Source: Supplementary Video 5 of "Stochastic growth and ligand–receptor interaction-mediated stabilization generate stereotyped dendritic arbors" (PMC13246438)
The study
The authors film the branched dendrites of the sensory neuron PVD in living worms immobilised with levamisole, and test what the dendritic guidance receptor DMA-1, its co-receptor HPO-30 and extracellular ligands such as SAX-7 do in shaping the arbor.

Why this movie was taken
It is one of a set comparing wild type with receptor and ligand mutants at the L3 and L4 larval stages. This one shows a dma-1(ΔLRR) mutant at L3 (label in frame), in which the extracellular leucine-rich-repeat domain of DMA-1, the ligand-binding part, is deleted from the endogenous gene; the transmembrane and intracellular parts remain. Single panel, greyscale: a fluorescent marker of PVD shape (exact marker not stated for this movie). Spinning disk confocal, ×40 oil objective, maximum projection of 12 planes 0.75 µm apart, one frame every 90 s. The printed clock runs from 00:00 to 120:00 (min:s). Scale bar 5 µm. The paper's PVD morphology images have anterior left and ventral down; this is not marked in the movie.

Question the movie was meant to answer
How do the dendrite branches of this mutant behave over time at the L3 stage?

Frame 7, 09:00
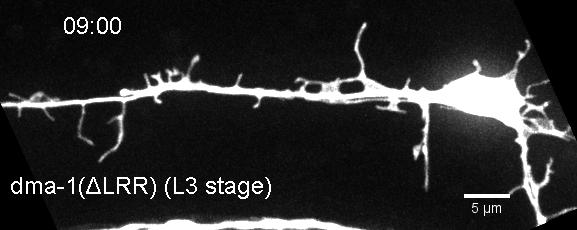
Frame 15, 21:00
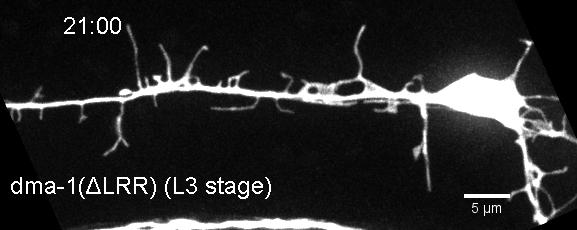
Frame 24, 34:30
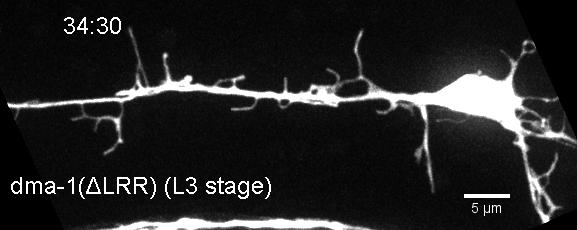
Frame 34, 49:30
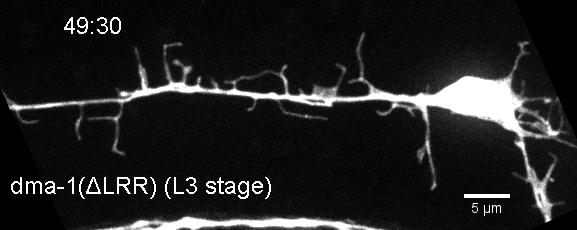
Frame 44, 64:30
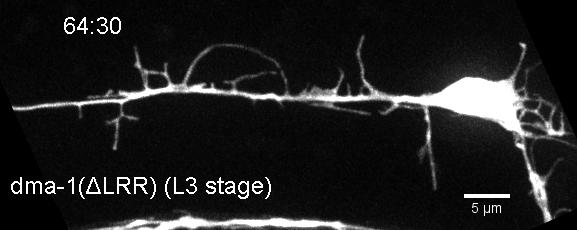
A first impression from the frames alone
Sheet-like webbing between neighbouring neurites, with a small window that closes over about 35 min. Seen: between the primary dendrite and a neurite running above it lies a continuous patch of intermediate brightness with sharp edges and pointed corners. At first it contains two dark windows. The smaller one shrinks to a dot by 33:00-34:30 and is gone by about 37:30. The patch then persists as a low trapezoid to 120:00. Similar grey triangles fill the angle at the base of the long dorsal branch (09:00-57:00) and the ventral twig (16:30-34:30). The notes treat these only as gaps enclosed by neurites. Established: PVD higher-order dendrites are usually described as thin, filopodium-like processes. Inference: residual receptor signalling without ligand might spread actin assembly into lamellae rather than focus it at tips, so the cell webs the space between branches. Alternatives are a bundle of unresolved fine neurites, or blur from neurites stacked in depth.

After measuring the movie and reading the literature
Nerve branches grow thin sheets that close holes
In one worm neuron whose dendrite receptor lacks its ligand-binding part, a sheet-like patch of membrane fills part of the gap between two neighbouring branches and closes a small hole, and one neuron lacking the ligand SAX-7 does much the same.

Counts first. A sheet between branches with a closing hole is clear in 2 of 6 movies, one neuron each: dma-1(ΔLRR) L3 and sax-7(null). Among the four movies with impaired ligand binding that is two of four. The tests that would settle its nature and cause (single z-planes, an actin marker, matched counts) cannot be run on these projections.

What is seen. In the ΔLRR neuron a flat patch fills part of the space between the primary dendrite and a neurite above it. In frames 17-25 it averages 132-160 grey levels, about the peak of one thin branch (126-141), while the gap beside it reads 17-20. It is 1.4-2 µm wide, at least four neurite widths, and no stripe was seen to persist between frames. Blur cannot do this, because the gap next door is dark. Packed fine neurites remain possible.

A small window in the patch closes. It grows to 1.5 µm² (frame 7), loses two thirds in 4.5 min as a process juts in, pauses and is gone at 37:30; its centre then reads bright. Dimming would enlarge it, as happened to the large window. The first reader is corrected on two points: closure is stepwise, and the patch later detaches and shrinks to a ragged remnant.

In sax-7(null), a bar cuts a small hole from an arch; it closes in about half an hour while the arch thickens into grey sheet.

What goes against a receptor cause. lect-2(null) L3 shows loops that narrow by branch movement, with no sheet. ΔLRR L4 is crowded, with 27 small holes, but has no broad sheet. Wild type had no such holes to fill, so it is not a fair negative. dma-1(null) shows, by eye, a filled triangle with a hole. The paper's Rac readout in ΔLRR equals wild type, and DMA-1(ΔLRR)::GFP lies mostly around the soma. Residual receptor signalling as the cause is therefore untested and not favoured; a generic response of closely spaced, unstable branches is at least as likely.

Place in the literature. The paper's text passages found and nine figures opened do not describe sheets; it plots branch counts and lengths. Its listed strains carry membrane-bound markers, suited to showing lamellae. The nearest opened work, PMC8290545, already describes lamellipodia-like swellings in PVD proposed to be built by the WAVE complex downstream of DMA-1. What is left as new is a lamella spanning two neurites and sealing a gap: a modest extension of a known protrusion type.

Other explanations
1. Tightly packed fine neurites merged in the projection, about 15-20%. FOR: only a maximum projection at 0.75 µm steps; fine neurites run parallel just below the primary dendrite; faint stripes in single frames; the patch core is not perfectly even (sd 26-37). AGAINST: no stripe seen to persist; small holes stay smooth as they shrink; sax-7 webs read about 150-250 over several µm². Only z-planes can exclude it.
2. Blur from the saturated primary dendrite, under 5%. AGAINST: the neighbouring window reads 17-20 and the small window about 20 at 7 px across.
3. Bleaching or display scaling, under 5%. AGAINST: the neighbouring window grew at the same threshold.
4. A generic effect of crowded branches (or of levamisole immobilisation), with a real sheet but no receptor cause, about 60%. FOR: webs only where branches lie close; wild type had no persistent small holes to fill (0 found), so its lack of webs is not a fair negative; possible web in dma-1(null). AGAINST: dma-1(ΔLRR) L4 is very crowded (27 persistent small holes) yet shows no broad sheet. The same fact also counts against a ΔLRR-specific cause.
5. Branch collapse closing a loop. This occurs in lect-2, where a twig loop narrows and re-forms with no grey sheet (frames 28-50), so a vanishing hole alone does not prove a web.
6. Self-fusion of branches as a first step: the movie cannot tell contact from fusion.

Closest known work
NEAREST, opened at passages: PMC8290545, two-step actin polymerisation in PVD, myr-GFP every 90 s. Same: swellings 'akin to lamellipodia', proposed to be made by the WAVE complex recruited by DMA-1/HPO-30, from which filopodia sprout; unc-34 mutants keep lamellipodia-like growth cones. Left as new: a sheet spanning two neighbouring neurites and sealing a hole, in ΔLRR and sax-7 neurons; not found in the passages read.
PMC9524629, opened at passages: CHDP-1 promotes actin in PVD dendritic growth cones; cites sax-1 (a kinase, unrelated to sax-7) mutants with lamellipodia-like cell-body protrusions. No webs between branches in the passages read.
PMC6370339, word search only: TIAM-1 and F-actin; no match for lamell, sheet, veil, web.
Search openings only, not opened: PMC10411975, HPO-30 tail recruits the WAVE complex; PMC8321406, PVD three-way junction geometry; PMC12296258, mature sheet-like dendrites of fly CO2 neurons, another cell type.

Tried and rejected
Automatic wide-sheet detector over six movies: rejected, since it flagged primary dendrite, nerve cord, soma halo and gut glow in every movie including wild type.
Small-hole tracker (dark holes of 6-250 px kept for 6 or more frames): found both positive controls (main x315,y92; sax-7 x439,y76). Counts: ΔLRR L3 8, wild type 0, dma-1(null) 1, sax-7 4, ΔLRR L4 27, lect-2 0. It does not tell web filling from branch collapse, drift or dimming, and it missed loops visible in lect-2 and the by-eye hole at the ventral process of dma-1(null), so it is not a web count and its zeros are weak.
The dma-1(null) hole measurement was cut off in the output; judged by eye only.
A first scale-bar script failed and was replaced.
Bleaching, blur and display scaling were tested and rejected as causes of closure.
The sax-7 file is listed L3 but labelled L4: stage uncertain.

